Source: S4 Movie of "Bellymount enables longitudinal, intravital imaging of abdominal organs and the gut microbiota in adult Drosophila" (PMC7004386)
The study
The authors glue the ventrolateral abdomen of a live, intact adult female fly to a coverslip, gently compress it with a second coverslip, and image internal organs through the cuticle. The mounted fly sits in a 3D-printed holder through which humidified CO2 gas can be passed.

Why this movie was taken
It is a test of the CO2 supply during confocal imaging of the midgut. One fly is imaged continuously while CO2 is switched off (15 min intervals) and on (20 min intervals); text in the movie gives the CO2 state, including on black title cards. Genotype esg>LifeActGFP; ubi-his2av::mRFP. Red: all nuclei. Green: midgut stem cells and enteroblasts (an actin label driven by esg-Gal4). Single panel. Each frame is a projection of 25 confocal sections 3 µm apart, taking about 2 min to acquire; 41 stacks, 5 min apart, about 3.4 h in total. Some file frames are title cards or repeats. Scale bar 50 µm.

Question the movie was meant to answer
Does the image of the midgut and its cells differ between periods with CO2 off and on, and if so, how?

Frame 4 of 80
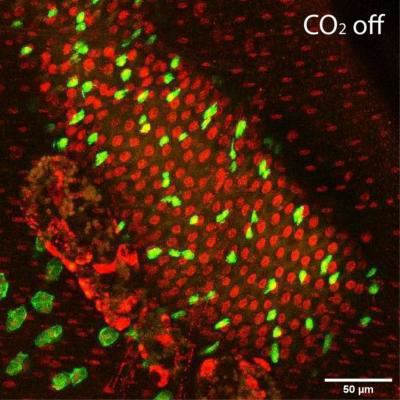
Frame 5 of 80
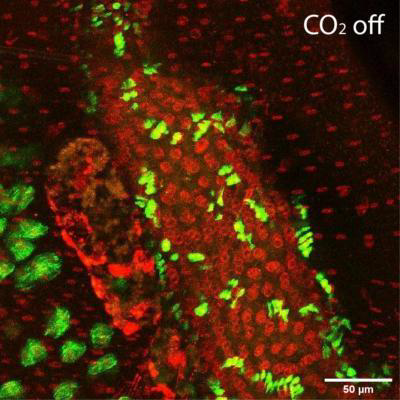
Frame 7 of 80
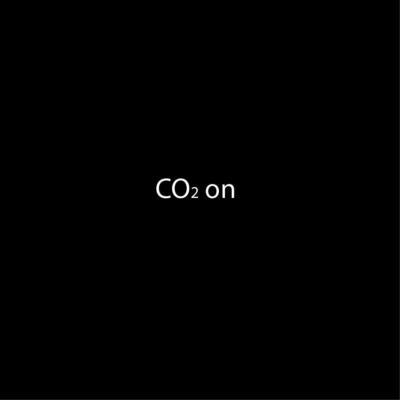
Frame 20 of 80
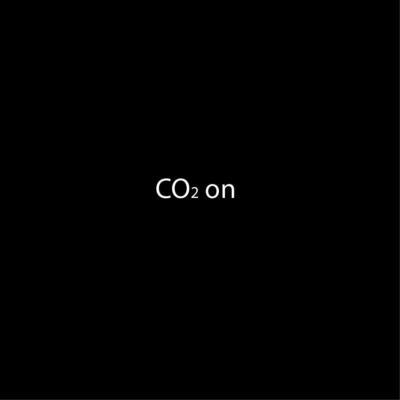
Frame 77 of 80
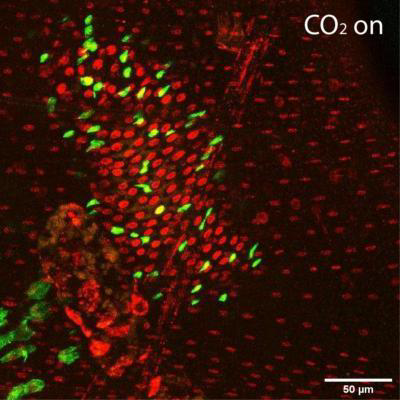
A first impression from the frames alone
Some sliver rows may hold more copies than one cell's depth allows, hinting that the gut moves along the focus axis too. Seen: some rows appear to contain roughly eight or more slivers. From the background, sections are 3 µm apart, so eight consecutive copies of one cell would span more than 20 µm in depth. Established: midgut progenitors are small cells, expected to span only a few sections even allowing for axial blur. Inference: either the wall was rising or sinking with the advancing focus, as radial gut expansion or sinking would produce, or several neighbouring cells merged into one row. The notes treat the slide as mainly lateral. A depth component would make sliver counts a crude record of radial gut movement, and might also explain the gut receding from view by frame 77.

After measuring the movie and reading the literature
Long rows look like merged neighbouring cells
The longest row in frame 74 is best explained as three neighbouring stem cells, each pictured about three times while the gut slid sideways, so it is not evidence that the gut also moved in depth, although the second named row, in frame 5, could not be traced.

Depth motion within a stack cannot be tested here, because raw sections are not available. What can be tested is whether the long rows require it. One of the two named rows can be traced, and it does not.

The frame 74 row is real: nine green peaks over about 62 µm. The frame 5 row shows eight or nine slivers by eye, but only five peaks in a straight profile. The six other rows profiled in these frames have three or four peaks each.

Frame 69, a nearly still stack, shows nine recognisable progenitors in the lower gut, three of them in a line. Searching for this pattern finds all nine positions at one tight site in frames 70, 74, 19 and 6; the other nine frames tested reach seven or eight, mostly at scattered sites. In frame 74 the three line cells map along the long row, giving about three copies per cell. The same mapping puts two cells in the long row of frame 19 and two in each of two long ladders in frame 70. So four of five long rows examined match two or three neighbours; frame 5 stayed untraced. Fig 1F agrees: a seven-sliver row lies where the CO2-on panel has two cells, and one marked cell has five copies. A row-sized box around quiet cells holds two or more cells over half the time, so merging should be common.

Some measurements weaken this. Held-out positions miss by up to 10 px or more, chance scores reach eight of nine, and some landmarks were picked by eye. Depth controls disagree: S5 nuclei span four to five 3 µm sections, but S7 nuclei are only about 4-6 µm deep, though noisy and few. Flank tilt, blur and within-section scanning effects remain possible contributors.

The gut's recession is also not evidence of depth motion during a stack. The lower gut drops out in one step in two of six CO2-on periods (60-61, 74-75), not in the other four. Sinking, shape change and a shifted stack all remain possible, since a projection keeps the epidermis visible.

The source paper reports repeated images of single cells from movement. The same markers showed such duplications in Martin et al. 2018, whose authors also asked for correction of z-movements within a stack. What is left as new is a caution: slivers in a row should not be counted as copies of one cell until neighbours are separated.

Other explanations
1. Gut wall moves with the focus and lengthens rows (about 10% as main cause; small motion may well exist, untested). For: S7 nuclei suggest few sections per cell; visible lower gut changes between stacks. In 2 of 6 CO2-on periods low-gut green area drops by over 70% between the first two stacks (frames 60-61: 863 to 213 µm²; 74-75: 1521 to 96) with epidermis within about 2 µm. Against: the other 4 of 6 periods do not show this drop (850 to 856, 966 to 808, 1021 to 751, 638 to 604); frame 74's 1521 is inflated by copies; 6 of 6 other rows have only 3-4 peaks.
2. Blur or cells on the steep gut flank span more sections without motion (about 25% as contributor). For: fine ladders at the gut edge in frames 30 and 55 by eye; 13-18% of S5 gut nuclei reach 8 or more sections at quarter maximum, inflated by crowding.
3. Scan shear, averaging or repeats within one section (about 15%; untested, no scan settings given). Would also produce more copies per cell without depth motion.
4. Focus or stack-range drift explains the frame 77 recession (about 25%). A projection keeps the epidermis in view even if the stack shifts, so this is not excluded. Most loss is one step, 74 to 75.

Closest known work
Nearest, opened: PMC6277200 (Martin et al., eLife 2018), same markers, adult midgut through a cut window. Raw z-projections show 'blurring and duplications' from movement during z-stack acquisition, mostly fixed with StackReg; about 30% of blurred movies were not fixable, and the authors call for algorithms 'that correct for z-movements within a stack'. Same: the artefact and the thought of depth motion. Different: preparation, no CO2 toggling, no merged-row analysis. Left as new: only the caution that a long row can be several cells.
Also opened: PMC8546075 (FlyVAB), CO2 to minimise midgut movement; PMC7187339 (review), lateral and axial motion artefacts, gut peristalsis. Not opened, abstract only: PMC6037484 (Galene, 2D/3D motion correction).

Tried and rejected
- Straight profile on the bent frame 5 row: 5 peaks, not the 8-9 seen.
- Tracing frame 5 cells: adjacent-frame blob matching gave 15-17 matches; pattern search gave 7/9 at scattered sites. Untraced.
- Horizontal-track neighbour counts of single cells (18% within 25 µm, 44% within 58 µm) were supplemented with the box null.
- Epidermis registration to frame 77 correlated poorly; pairwise version r 0.45-0.69.
- Gut-area mask as depth gauge: affected by haze and brightness; dropped.
- 75 to 77 scale change (0.949 on one axis, 48 cells) cannot separate sinking from contraction.
- My first draft said the lower gut vanishes when CO2 returns: true for only 2 of 6 CO2-on periods, so withdrawn.

